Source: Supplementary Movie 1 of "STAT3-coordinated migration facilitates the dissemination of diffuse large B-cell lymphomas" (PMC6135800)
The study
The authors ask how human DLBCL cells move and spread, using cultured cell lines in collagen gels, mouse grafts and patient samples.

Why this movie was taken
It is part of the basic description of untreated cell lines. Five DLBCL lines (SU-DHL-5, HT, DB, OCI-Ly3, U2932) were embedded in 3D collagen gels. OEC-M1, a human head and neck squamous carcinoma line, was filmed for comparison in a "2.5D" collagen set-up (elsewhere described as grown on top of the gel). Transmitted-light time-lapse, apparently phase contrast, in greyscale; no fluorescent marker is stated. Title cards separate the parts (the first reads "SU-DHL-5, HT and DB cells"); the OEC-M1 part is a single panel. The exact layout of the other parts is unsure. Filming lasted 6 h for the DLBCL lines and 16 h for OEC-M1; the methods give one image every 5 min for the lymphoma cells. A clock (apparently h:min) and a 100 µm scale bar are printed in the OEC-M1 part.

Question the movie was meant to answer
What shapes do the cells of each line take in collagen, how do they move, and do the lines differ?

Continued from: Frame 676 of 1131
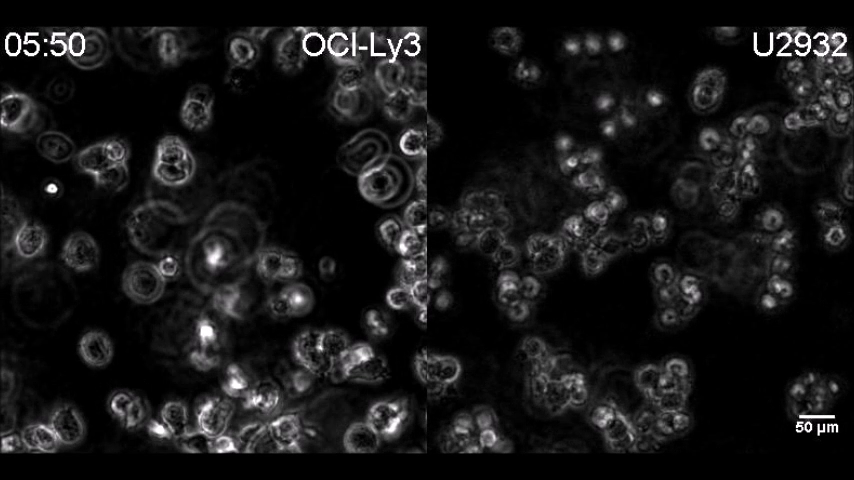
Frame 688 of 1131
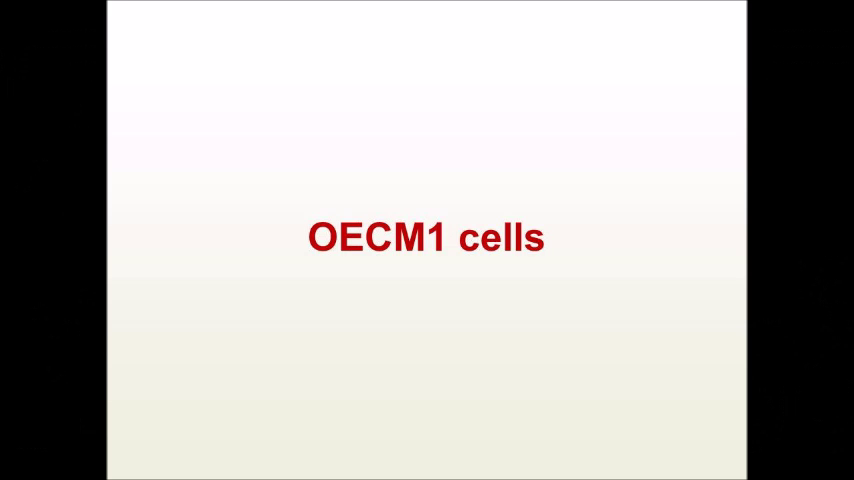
The lymphoma record closes with motility split within both classes: OCI-Ly3 cells were still crawling and reshaping up to the last image shown, at 05:50, while U2932 cells kept their clusters. As SU-DHL-5 and HT also travelled but DB did not, the usual germinal-centre-like and activated-B-cell-like labels do not predict movement in these five lines. The two static lines are also the most clustered, so cell–cell adhesion may restrain them, although poor polarisation could leave daughters together just as well.

A card now introduces the OEC-M1 carcinoma cells, with none yet in view. Stable elongation with broad or long protrusions would suggest adhesion-based, mesenchymal-like movement; compact cells with brief bulges would be closer to the lymphoma pattern. Because OEC-M1 cells probably sit on top of the gel, they may be less confined than embedded lymphoma cells, so any difference could reflect the set-up as well as cell type.

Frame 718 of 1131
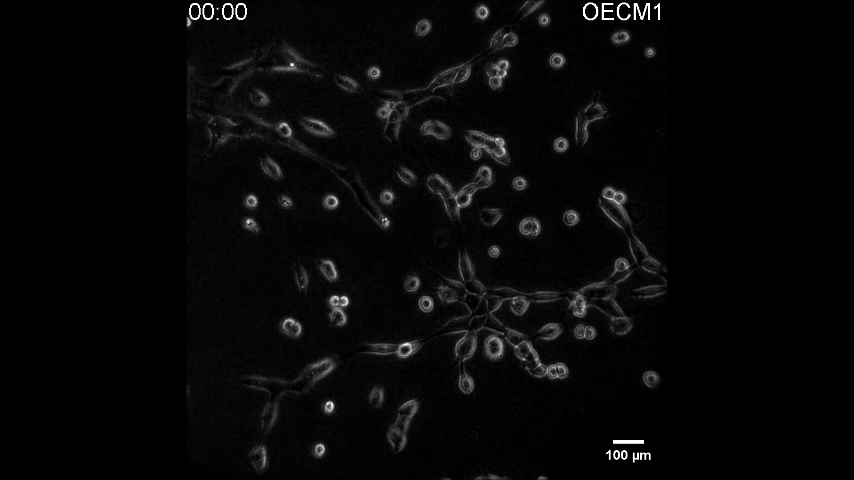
OEC-M1 cells already look very different from the lymphoma cells at 00:00: many are spindle-shaped and joined end to end in branching chains, some radiating from a central cell cluster. This suggests firm grip on the collagen, probably through integrin adhesions and actin-rich protrusions, with cell–cell contacts linking neighbours. The chains may follow collagen that the cells have pulled into aligned tracks, as other carcinoma and fibroblast cultures do, but no fibres are visible here.

The line is mixed, however. Many cells are round and bright, single or in pairs, including two perched at the end of an elongated cell. They could be newly divided, not yet spread, weakly attached, dying or in a rounded amoeboid state; only later images can separate these.

Elongation alone does not show travel, and the chains must have formed before filming. By the bar, round cells are about 40 µm across, so absolute size again needs caution.

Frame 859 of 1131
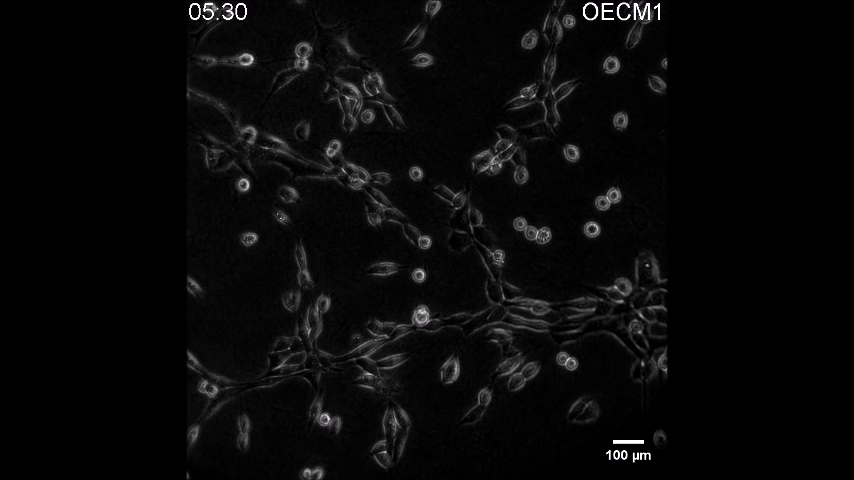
OEC-M1 cells are remodelling a multicellular network rather than travelling mainly as compact singles. The central star-like cluster gives way to a broad cord of parallel spindle cells by 05:30, which also reaches a branching group that was separate at 00:00. This sustained elongation and alignment fit adhesion-based, mesenchymal-like movement, with neighbours and perhaps pulled collagen serving as tracks, though neither fibres nor adhesions are visible.

Individual links are less permanent. The branch above the cord gathers cells, opens into an arch with two legs by 02:50–03:40, then loses one leg by about 04:00. Tension probably broke that contact, but cells may simply have crawled away. Another strand, whose tip had drawn back slightly, bears a chain of cells well beyond its former end by 05:30, suggesting collective advance or recruitment.

Some round cells are dividing. Within the branch, one cell rounds up by 02:10, is two round bodies by 02:30, and both flatten back into the chain by 03:10, so division removes a cell from the network only briefly. Elsewhere one member of a round pair probably divides at about 02:50, and its two small products later line up with the larger cell as a row of three. Many other cells stay round for hours, so division does not explain them all.

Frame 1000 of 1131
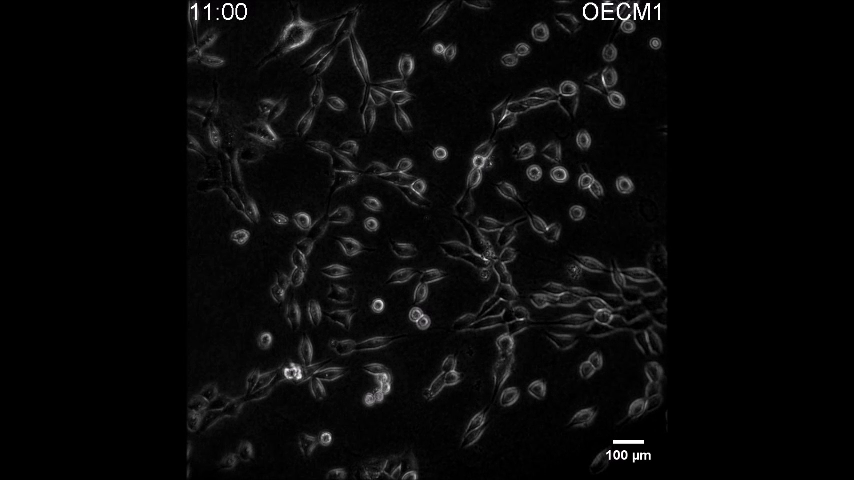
OEC-M1 cells keep rebuilding their network, and even its main cord proves temporary. The cord is continuous at 06:30 but has parted by about 07:00–07:20, its left strand drawing away while the right part later loosens into a more open mesh. The diagonal strand reaches the central column by about 08:10 but is separate again by 11:00. Probably spindle cells pull on neighbours and the gel, breaking weak contacts and crawling to new ones. Tension is not measured, so active detachment is equally possible.

Division is now clear, and one case is abnormal. An angular cell below the cord rounds up at 05:40, blebs and splits at 06:40, and is three similar round bodies by 07:10, all of them spread as spindles by 07:40. Three daughters indicate a multipolar mitosis, and other work shows that such divisions can be survived (PMC13325660). Within a strand, another cell is round from 09:20 and cleaves into two lobed bodies at 10:50–11:00, so this round phase was mitosis.

In the row of three, the larger cell turns rough at 08:10 and is loose debris by 10:10, probably dead, while the other two slowly spread into spindles.

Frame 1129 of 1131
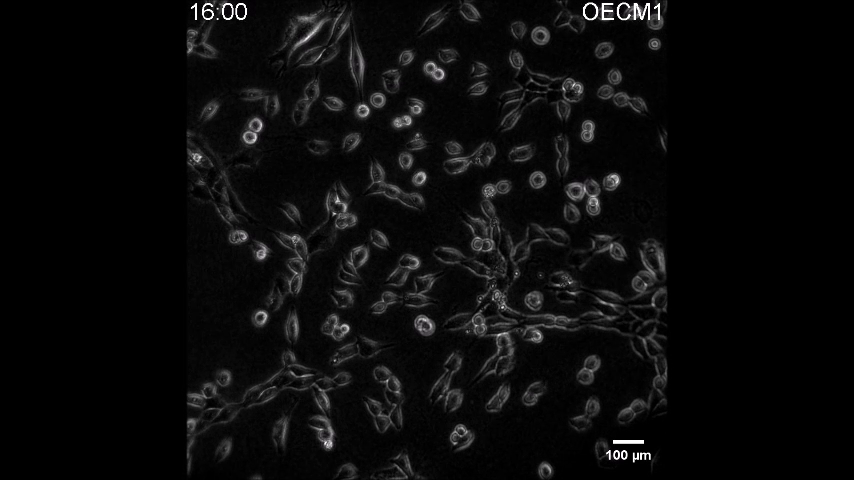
OEC-M1 cells keep dividing while they rebuild their network, which explains some of the round cells. Beside the left strand, a spread cell draws in by 11:20, stays a compact oval until 13:50, becomes fully round at 14:00 and is two similar bodies by 15:10. Its mitotic rounding thus lasts about an hour, after a longer compact phase. A very large cell near the upper edge pulls in its processes, is round from 12:40 to 13:20, and blebs as three lobed masses at 13:30. It is then two unequal round bodies from 13:50, and spreads again by 14:20. This fits blebbing around cytokinesis in a perhaps polyploid cell, but once flattened the two bodies share one outline, so complete separation is not shown. In the central hub, by contrast, a round cell breaks into bright granules at 12:50 that persist to 16:00, probably apoptotic debris.

The chain joining the hub to the upper arch thins and parts by 13:30. Cells on each side then regroup into branched clusters, while the cord right of the hub straightens. This sustained elongation differs from compact lymphoma crawling, though the gel set-up may contribute. Other round cells remain unexplained.

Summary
DLBCL cells in collagen stay mostly compact, and the motile ones crawl by repeated short-lived shape change, probably cortical actomyosin contraction with weak, brief grip, though no actin, myosin or adhesion is visible. All five lines start mostly rounded at 00:00. SU-DHL-5 and HT cells redistribute around stationary neighbours within 25–30 min and keep doing so to 06:00, while DB pairs and clumps hold their places. OCI-Ly3 cells crawl as individuals to at least 05:50, tapering, bending and rounding again between 5-min images; one carries a uropod-like rear knob from 01:45 to 02:05. U2932 clusters only turn or shift slightly. Some resting cells are dividing: OCI-Ly3 cells split at about 04:55, 05:05 and 05:35, and DB cells at about 01:00, 02:45 and 05:30. An OCI-Ly3 cell and probably a DB cell die.

OEC-M1 carcinoma cells instead form networks of spindle cells. A broad cord exists by 05:30 and parts by 07:20, and other links break and re-form to 16:00, suggesting adhesion-based pulling and crawling. Some rounded OEC-M1 cells divide, one into three daughters, and others die.

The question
The movie answers largely. All five lymphoma lines take mainly rounded or compact shapes, with transient ovals, rods, tapers and two-lobed forms; only one narrow HT body stays elongated for over an hour. Motility differs clearly: SU-DHL-5, HT (frames 31–340) and OCI-Ly3 (376–676) travel, whereas DB and U2932 stay largely in place. Images three hours apart remain alike for DB and U2932 (correlation about 0.8) but not for SU-DHL-5, HT and OCI-Ly3 (about 0.3–0.5). OEC-M1 contrasts with sustained elongation and chains (718–1129), although its different gel set-up could contribute, and many of its cells are round.

The mechanism remains inferred here. Five-minute images miss most bleb cycles, depth overlap confuses identities, and speeds of single cells were not measured. Amoeboid movement is the best reading, and other work describes DLBCL movement in these terms (PMC8508075). In a companion movie of the same study the ROCK inhibitor H1152 leaves SU-DHL-5 fields nearly static (three-hour correlation 0.77, against 0.30 with DMSO), which supports a need for contractility.

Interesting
1. The two static lines, DB and U2932, are also the most clustered, and DB cells appear to divide without their products moving apart. Poor motility could therefore build the pairs and clumps by itself, without strong adhesion. I am fairly sure of the DB divisions, less so of two possible U2932 ones; adhesion is not excluded. Embedding verified single cells, with or without LFA-1/ICAM-1 blockade, and tracking daughters would separate these.

2. Motility does not follow the usual cell-of-origin classes: each contains moving and static lines. Cortical contractility or chemokine responsiveness may matter more. I am confident about these fields, not the classes generally. Phospho-myosin staining of static and motile lines, more lines of each class, and CXCL12 addition would test this.

3. OEC-M1 divisions are sometimes abnormal. One cell gives three daughters by 07:10, all of which respread. A very large cell blebs as three lobes at 13:30, becomes two unequal bodies and flattens within one outline, so cytokinesis may have failed. The three-way division is clear; polyploidy and extra centrosomes are guesses. H2B and centrin imaging every minute, with DNA content measurement, would show the spindle and daughter survival.

